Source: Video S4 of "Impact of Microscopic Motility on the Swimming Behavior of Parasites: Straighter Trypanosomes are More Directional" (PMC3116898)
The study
The authors film single Trypanosoma brucei brucei (bloodstream form, wild-type strain Lister 427) swimming in culture medium in a thin layer between slide and coverslip at room temperature. They sort cells by their tracks into tumbling, intermediate and persistent walkers, and ask how body shape and movement relate to these modes.

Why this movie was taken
It shows, at high speed, one cell classed as a tumbling walker (no persistent swimming direction); a companion movie shows a persistent walker. Transmitted light, 60x oil objective, no fluorescent marker; the authors generally record slightly out of focus to raise contrast. The single flagellum starts near the base of the cell and runs along the body to the flagellum tip; the ends are not labelled in the frames. Single panel, no clock or scale bar. Recorded at 1000 frames per second; the file holds many repeated frames (about 500 distinct of 3000), so the real time per file frame is unsure.

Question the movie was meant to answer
How do the body shape and the two ends of a tumbling cell move on the millisecond scale?

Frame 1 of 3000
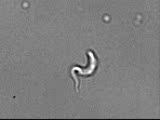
A single bloodstream-form *T. brucei* swims by bending its whole body with one flagellum, which leaves its pocket near the posterior end and runs attached along the cell to the anterior tip. From other work, dynein motors slide the axoneme's microtubules to make the bends, with the paraflagellar rod alongside, and the attachment zone passes these bends to a body stiffened by a corset of subpellicular microtubules. Waves usually travel from tip to base and pull the cell flagellum-first, while base-to-tip waves can reverse or reorient it. At this size viscosity dominates and the cell cannot coast, so net travel depends on the sequence of shapes it makes. The movie probes that sequence in a tumbling cell, which moves without keeping a direction.

Here the cell is strongly bent into an S: its thick part forms a broad arc, and a much tighter hook of opposite curvature sits where the body narrows into a slender, nearly straight end. The thick end is probably posterior and the thin one the anterior with the flagellum tip. The tighter bend in the thin part fits a more flexible region, where the flagellum has less body to deform. One frame cannot show which way the bends travel, or whether this fold persists.

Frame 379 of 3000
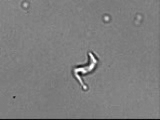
The flagellum keeps beating, and its bends already run from tip to base. Twice, the slender, probably anterior end hooks at its tip in the fold's own sense; each hook then moves in toward the fold while the limb behind it lengthens, and it flattens as it gets there. Between hooks the end of the limb foreshortens into a bright spot, probably the hairpin turn tilted out of the focal plane, so the beat is three-dimensional. A third turn is forming as the interval ends. Meanwhile the base of the limb swings around the fold toward the side of the thick end.

The thick body changes more slowly. Its broad arc opens into a straighter middle with a sharper bend near the probable posterior end, perhaps through flagellar bending, rolling of the body, or both.

The tight fold persists and stays nearly in place while two bends reach it, so it is not simply one passing wave crest. It may keep the thrust of the tip out of line with the body, turning the cell rather than pulling it forward; the cell makes almost no net progress.

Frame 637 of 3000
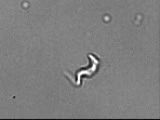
The flagellum runs about two more distal cycles, and the bends again travel from tip to base, now mainly in the sense opposite to the fold. In the first cycle, the distal flagellum folds back as a hairpin beside the stretch behind it, then swings outward while its end begins to curve the other way. The hairpin bend moves toward the fold, weakens and flattens out before reaching it, leaving the limb almost extended. The tip then folds back again into a second hairpin of the same sense, which starts to open at the end of the interval.

The bright spot at the end of the limb is the out-of-plane turn of this hairpin, since a faint flagellum emerges beyond it each time.

The fold behind it persists, although its angle opens somewhat. The bend near the probable posterior end rounds and then straightens, perhaps as the body rolls. The cell still hardly advances: even with tip-to-base waves, the bent body probably keeps the distal thrust from adding up along one direction.

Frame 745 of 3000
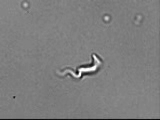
The flagellum now gives the clearest evidence so far that its beat runs from tip to base. The straight distal flagellum first curves at its very end; that crest then moves toward the body while the tip bends down behind it, and by the end the tip starts a further bend of opposite sign. Each new bend thus arises at the tip and follows the previous one inward, probably as dynein activity alternates between opposite sides of the axoneme. The hairpin opens into a rounded bend and closes in on the fold, shortening the stretch between them.

The fold itself barely moves, so the incoming bends seem to crowd against the thicker body instead of passing smoothly along it. The mid-body straightens and swings more into line with the flagellum, while the bend near the probable posterior end sharpens. The cell lengthens from both ends around the fold, so this is mainly unfolding, not forward swimming. Normal wave direction alone evidently does not guarantee progress.

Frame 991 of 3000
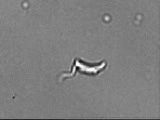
The cell now turns its body without swimming forward: between its middle and later phases the thin flagellum swings sharply to one side while the thick body rotates the opposite way about the fold, by roughly 15 to 20 degrees. Such counter-rotation is expected of a freely suspended swimmer at this scale, where thrust and drag torques must balance.

The trigger is probably a bend arriving from the tip. Successive bends again form at the tip and move inward, with two outcomes. First, the crest curved like the fold flattens away, and the two opposing bends on either side of it join into one. Then the next crest of the fold's sense moves in, this joined opposing bend flattens, and the crest runs into the fold, leaving a sharp corner. The tip then curls into another hairpin, which reopens closer to the body.

Incoming bends may therefore renew the fold, but not in every cycle. Meanwhile the sharp posterior bend spreads into a smooth arc along the body, perhaps with some rolling.

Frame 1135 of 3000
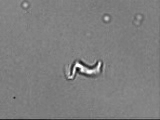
The flagellum completes another tip-to-base cycle, and again the wave can be followed into the fold. The distal bend that curves the same way as the fold moves inward as the opposing bend ahead of it flattens, leaving one smooth arc. That arc then joins the fold, making it rounder. This strengthens the idea that the fold is renewed by arriving bends, with the stiffer, thicker body probably slowing their passage.

Dynein activity then seems to switch sides at the tip: a small hook of opposite sign forms, deepens into a hairpin and draws closer to the fold as the distal limb behind it lengthens.

While the flagellum swings inward, the body rotates the opposite way and the angle between them narrows. The bend near the probable posterior end then sharpens until that end turns up steeply, perhaps an earlier bend passing through the body, or the body rolling. The cell shortens from both ends while the fold hardly moves, so it refolds and gains almost no distance.

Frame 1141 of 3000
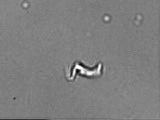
The cell essentially holds its folded shape: the hairpin in the distal flagellum, the fold behind it and the upturned, probable posterior end all remain in the same arrangement. The interval is very short and may include only one or two distinct recorded images. In other work, bloodstream-form flagella take tens of milliseconds per beat, so dynein-driven sliding would be expected to advance a bend only slightly here.

The hairpin turn becomes a little fainter and less square, perhaps because the flagellum is rounding or tilting out of focus, but this is too small to count as a new phase of the wave. The whole cell shifts slightly sideways to its long axis, without a matching change in shape; a nearby speck shifts the same way, so this is probably image displacement rather than swimming. The interval neither strengthens nor weakens the idea that arriving bends renew the fold.

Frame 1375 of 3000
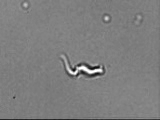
The flagellum sends more bends from tip to base, but this time the bend that curves like the fold dies out before reaching it. As the hairpin opens and closes in on the fold, the tip forms that bend and then curls the opposite way, as if dynein activity had switched sides. The middle bend flattens between its two neighbours, which merge into one arc as the distal flagellum swings outward. Renewal of the fold thus fails again, as in one earlier cycle; it persists here anyway, becoming shallower and rounder and shifting toward the body by about a tenth of a cell length, as a slowly travelling bend would. Crowding against the stiffer body may cancel opposing bends, though out-of-plane bending could hide part of one, since the tip blurs midway.

The upturned, probable posterior end flattens into line, leaving a small bright spot, perhaps because a bend runs off that end or the end rolls. The cell lengthens at both ends around the fold, again without clear forward progress.

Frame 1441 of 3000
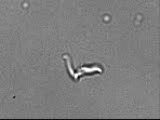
The cell hands its fold over to the next bend. The old fold flattens and broadens backward into the body, while the opposing bend just in front of it, which came in from the tip, tightens from a rounded bend into a corner. This corner becomes the new hinge, curved the opposite way. A train of bends slowed where the flagellum meets the thicker body would behave like this, so the fold is probably not one fixed structure. Contrast breaks up in the narrow stretch between old fold and new hinge, so out-of-plane bending, rolling or image compression may hide part of the change.

The distal flagellum straightens first as its tip fades, probably tilting out of focus. The tip then reappears and hooks to the side opposite to the new hinge's curvature, brightening as it curls, as expected if dynein activity has again switched sides there.

Behind the hinge, the mid-body trough flattens and the probable posterior end reverses from level to turned down, leaving one broad arc of the old fold's sense. This is consistent with bends eventually running out through the stiff body. Both ends draw in, so the cell refolds without swimming forward.

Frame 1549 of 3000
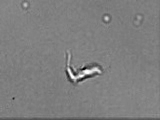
The flagellum runs another tip-to-base cycle, and this time the bend opposing the new hinge dies out. The tip hook first lengthens into a limb folded out to the side, then its end curls the way the hinge does, as if dynein activity had switched sides again. While this new bend grows, the opposing one moves toward the hinge and flattens. The distal flagellum then swings quickly through about a right angle, leaving two bends of the same sense, the new one and the hinge, with a short stretch between. They have not merged, so whether this bend renews the hinge remains open.

The limb looks abruptly thinner and fainter beyond the new bend and contrast stays patchy along the body behind the hinge, but image compression could cause both, so neither is good evidence for rolling or for where the flagellum becomes free.

As the flagellum swings, the body rotates modestly the opposite way, again as torque balance predicts. The probable posterior end stays turned down. The cell spends this beat turning, not advancing.

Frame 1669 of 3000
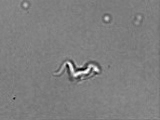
The flagellum settles the question left open in the last note: the bend arriving from the tip does join the hinge. The short stretch between them disappears and the two become one smooth arc, so this cycle supports renewal of the hinge by incoming bends, although earlier cycles did not always.

The tip then hooks the opposite way, probably as dynein activity switches sides, and the hook deepens into a hairpin that moves closer to the hinge. The folded-back distal flagellum lengthens and swings outward, and its end begins to curve in the hinge's sense again, starting the next bend.

As the limb opens, the hinge sharpens to a corner and the body behind it changes quickly from nearly straight to a trough with a crest near the probable posterior end, so the cell is again one alternating series of bends from tip to posterior end. Both the hinge and the posterior end stay nearly in place, and most of the forward gain is the limb reaching out, so even this clear tip-to-base cycle brings almost no advance.

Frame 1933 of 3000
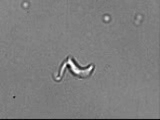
The cell hands its hinge over a second time and now advances. The old hinge opens into a broad trough that moves backward into the mid-body, while the former hairpin, curved the other way, takes its place where limb meets body. Bends from the tip do therefore travel on into the thick body, slowly.

The flagellum meanwhile completes another tip-to-base cycle. Its end, still curved in the old hinge's sense, curls sharply in the new hinge's sense and briefly points out of focus. The bend between flattens, and the curl spreads into a shallow arc continuous with the hinge. The tip next hooks the opposite way, probably after dynein activity switches sides.

As the limb swings in, the body turns modestly the other way, as torque balance requires, and the hinge narrows. The crest near the probable posterior end flattens out, perhaps as a bend runs off that end. The trough shows a broader, paler side that lasts through the interval, which favours rolling about the long axis. The whole cell shifts flagellum-first by nearly a tenth of its length, the posterior end following, even though the hinge stays nearly in place.

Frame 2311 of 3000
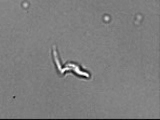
The flagellum runs about one and a half tip-to-base cycles and again feeds the fold. The hooked tip first opens into a wave with an opposing bend and, behind it, a new bend in the fold's sense. The opposing bend then flattens in place, the new bend runs into the fold, and limb and fold become one smooth, rounder arc, so renewal is seen here. The tip next folds back as a hairpin, swings out quickly and ends briefly curved in the fold's sense before nearly straightening.

The opposing bend now presses close to the fold as a sharp corner, while the fold flattens into a low arch that shows two bright strands. The hinge is thus passing once more to the next bend from the tip. Probably the narrow body rolls there, separating attached flagellum from body edge in view, though overlap from an out-of-plane bend could look similar.

Meanwhile the upturned, probable posterior end comes into line through a briefly blunt stage, which fits a bend running off that end, rolling, or both. The cell reshapes and reorients, and shifts flagellum-first by only about a twentieth of its length.

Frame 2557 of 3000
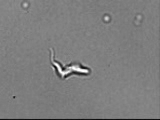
The flagellum runs another tip-to-base cycle, and it now feeds the sharp corner next to the low arch of the old fold. The almost straight limb first curves at its tip in the corner's sense, and that shallow arc moves inward and runs into the corner, which tightens. The tip then hooks in the old fold's sense, probably as dynein activity switches sides. The hook moves inward, but flattens once the tip bends back the other way, leaving two bends of the corner's sense. As earlier, the middle bend dies out before reaching the hinge.

The corner has now taken over as the hinge, the third such handover, so arriving bends renew whichever bend currently sits where limb meets body.

As the limb swings inward, the body turns the opposite way and its probable posterior end comes level; the limb then swings out quickly, reopening the corner. The double strand persists for most of the interval and then becomes less distinct, perhaps through renewed rolling. The corner barely travels, so the cell still pivots without advancing.

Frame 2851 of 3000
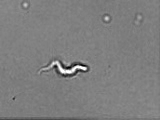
The flagellum again sends its hinge bend on into the body. First, the distal bend merges with the same-sense corner, leaving one smooth, rounder arc. The tip then turns out of focus and folds back into a hairpin of the opposite sense, and the limb beyond it swings out, probably after dynein activity switches sides. This hairpin crest becomes the next bend at the limb-body junction.

Meanwhile the body bends into an arc that turns the probable posterior end sharply down. Its jagged, double-edged look partway through is mostly an effect of image compression, so it says little about rolling. Late in the interval the old corner widens into a trough and shifts toward the posterior end. The crest behind it moves the same way, and that end swings from sharply down to nearly level, as if its bend were running off. The stationary-looking hinge is thus a slowed travelling bend that leaves through the body.

The cell now forms a more continuous, extended wave, but its posterior end has advanced only slightly, which lengthening and shape change could explain.

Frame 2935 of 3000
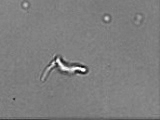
The flagellum turns the extended wave of the last interval back into a fold, so that shape was brief and did not begin sustained swimming. The small bend at the tip has the same sense as the sharp crest where limb meets body. It moves inward and broadens while the opposing bend between them flattens away, leaving the limb as one shallow arc leading to the crest. As in several earlier beats, the middle bend dies out and its neighbours join, probably because the stiffer body slows bends arriving from the tip.

The limb swings steadily toward one side while the body rotates the other way, so the angle at the crest narrows. Behind it, the trough and the bend near the probable posterior end become shallower more or less in place, so these bends mostly fade rather than clearly travel off. The limb now looks wider and double-edged, with broken contrast beside the crest, perhaps from tilting out of focus or rolling. The crest moves slightly sideways to the body and the cell shortens, without advancing flagellum-first.

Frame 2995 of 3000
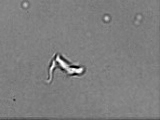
The flagellum starts its next beat as the cell folds further. The limb's shallow arc, curved like the crest, tightens and moves inward, while the tip straightens and then hooks the opposite way, probably because dynein activity switches sides there. This is again tip-to-base order, although the arc has not yet merged with the crest. The limb returns from a wide, double-edged shape to a thin strand, as expected if it tilts back toward focus.

As the limb swings in, the front of the body rotates modestly the opposite way and straightens, and the angle at the crest narrows. The trough sharpens closer to the probable posterior end, whose small hump disappears. I said these body bends mostly fade in place, but the trough now seems to travel backward; the mottled look of the posterior body may be image compression rather than rolling.

Both ends draw in around a nearly stationary crest. Within this interval the beat folds and turns the cell more than it moves it, but bends still run from tip to base and on into the body, and over the whole record the cell has shifted flagellum-first by about a third of its length.

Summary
The trypanosome beats one flagellum, and dynein-driven bends deform both the thin anterior limb and the thick body, whose microtubule corset resists bending. Without coasting, the cell moves only through its sequence of shapes. It starts as an S (frame 1). From the first interval on, bends arise at the tip and run toward the base, about 13 beats between 421 and 2986. They slow near the limb-body junction, where some join the bend already there and others die out. The bend at this junction looks like a standing fold, but it is replaced by the next bend of opposite sense around 1375–1441, 1669–1711, 2170–2400 and 2740–2850, and the old one broadens backward into the body. Limb and body counter-rotate about it.

The cell also advances. Against stationary beads, its beat-averaged centre stays put until about 1550, moves flagellum-first by about a tenth of a cell length during 1669–1933, and ends about a third of a cell length ahead. Passive drift cannot be excluded.

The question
The movie answers this partly. The body stays strongly bent and repeatedly folds and unfolds, so the distance between its ends varies. The thin, probably anterior end makes fast, wide swings from one side of the body to the other (991, 1441, 2311, 2995). The thick, probably posterior end moves less, turning up (991), down (1441) or level (2995) as body bends change and the body counter-rotates. The body axis turns by roughly 50 degrees, mostly between about 640 and 1030.

Millisecond timing stays uncertain. The file holds about 400–500 distinct images. If they were consecutive at 1000 per second, a beat would last about 26 ms (38 Hz), twice the 18 Hz reported for forward-swimming cells (PMC3499580), so images may be missing. Depth is hidden and the ends are unlabelled. The companion persistent walker also makes hairpins and sharp folds, with bends passing into its body, and shifts by only about a tenth of its length, so these short records do not by themselves separate the two modes.

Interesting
First, I see no base-to-tip wave, even in closely spaced frames. In other work, tumbling in culture comes with frequent beat reversals (PMC3499580). Here a folded cell turns and gains little with tip-to-base bends alone, at least until about 1550. I am fairly confident about the wave direction, less about the link to tumbling, since reversals may occur outside this short record. Curvature kymographs over many seconds, for many tumbling and persistent cells, would test it.

Second, middle bends often flatten while their neighbours join near the limb-body junction, and surviving bends linger there. A step in stiffness may slow or cancel bends. The flattening is fairly certain, the mechanism a guess. In one swimming trypanosome in blood, tip-to-base waves that failed to reach the posterior end drove no movement (PMC4752354), so poor transmission could explain slow progress. Bend speed along a labelled flagellum, before and after mildly altering the corset or attachment zone, would test this.

Third, the body shows a broad, pale side (1797–2000) and a double strand (2271–2520), suggesting rolling or twisting. Confidence is low to moderate: these views survive image refreshes, but defocus looks similar, and other double edges and faint lines (near 1669 and 2738) are compression effects. Fast multi-plane imaging of a labelled paraflagellar rod and cell surface would separate these.

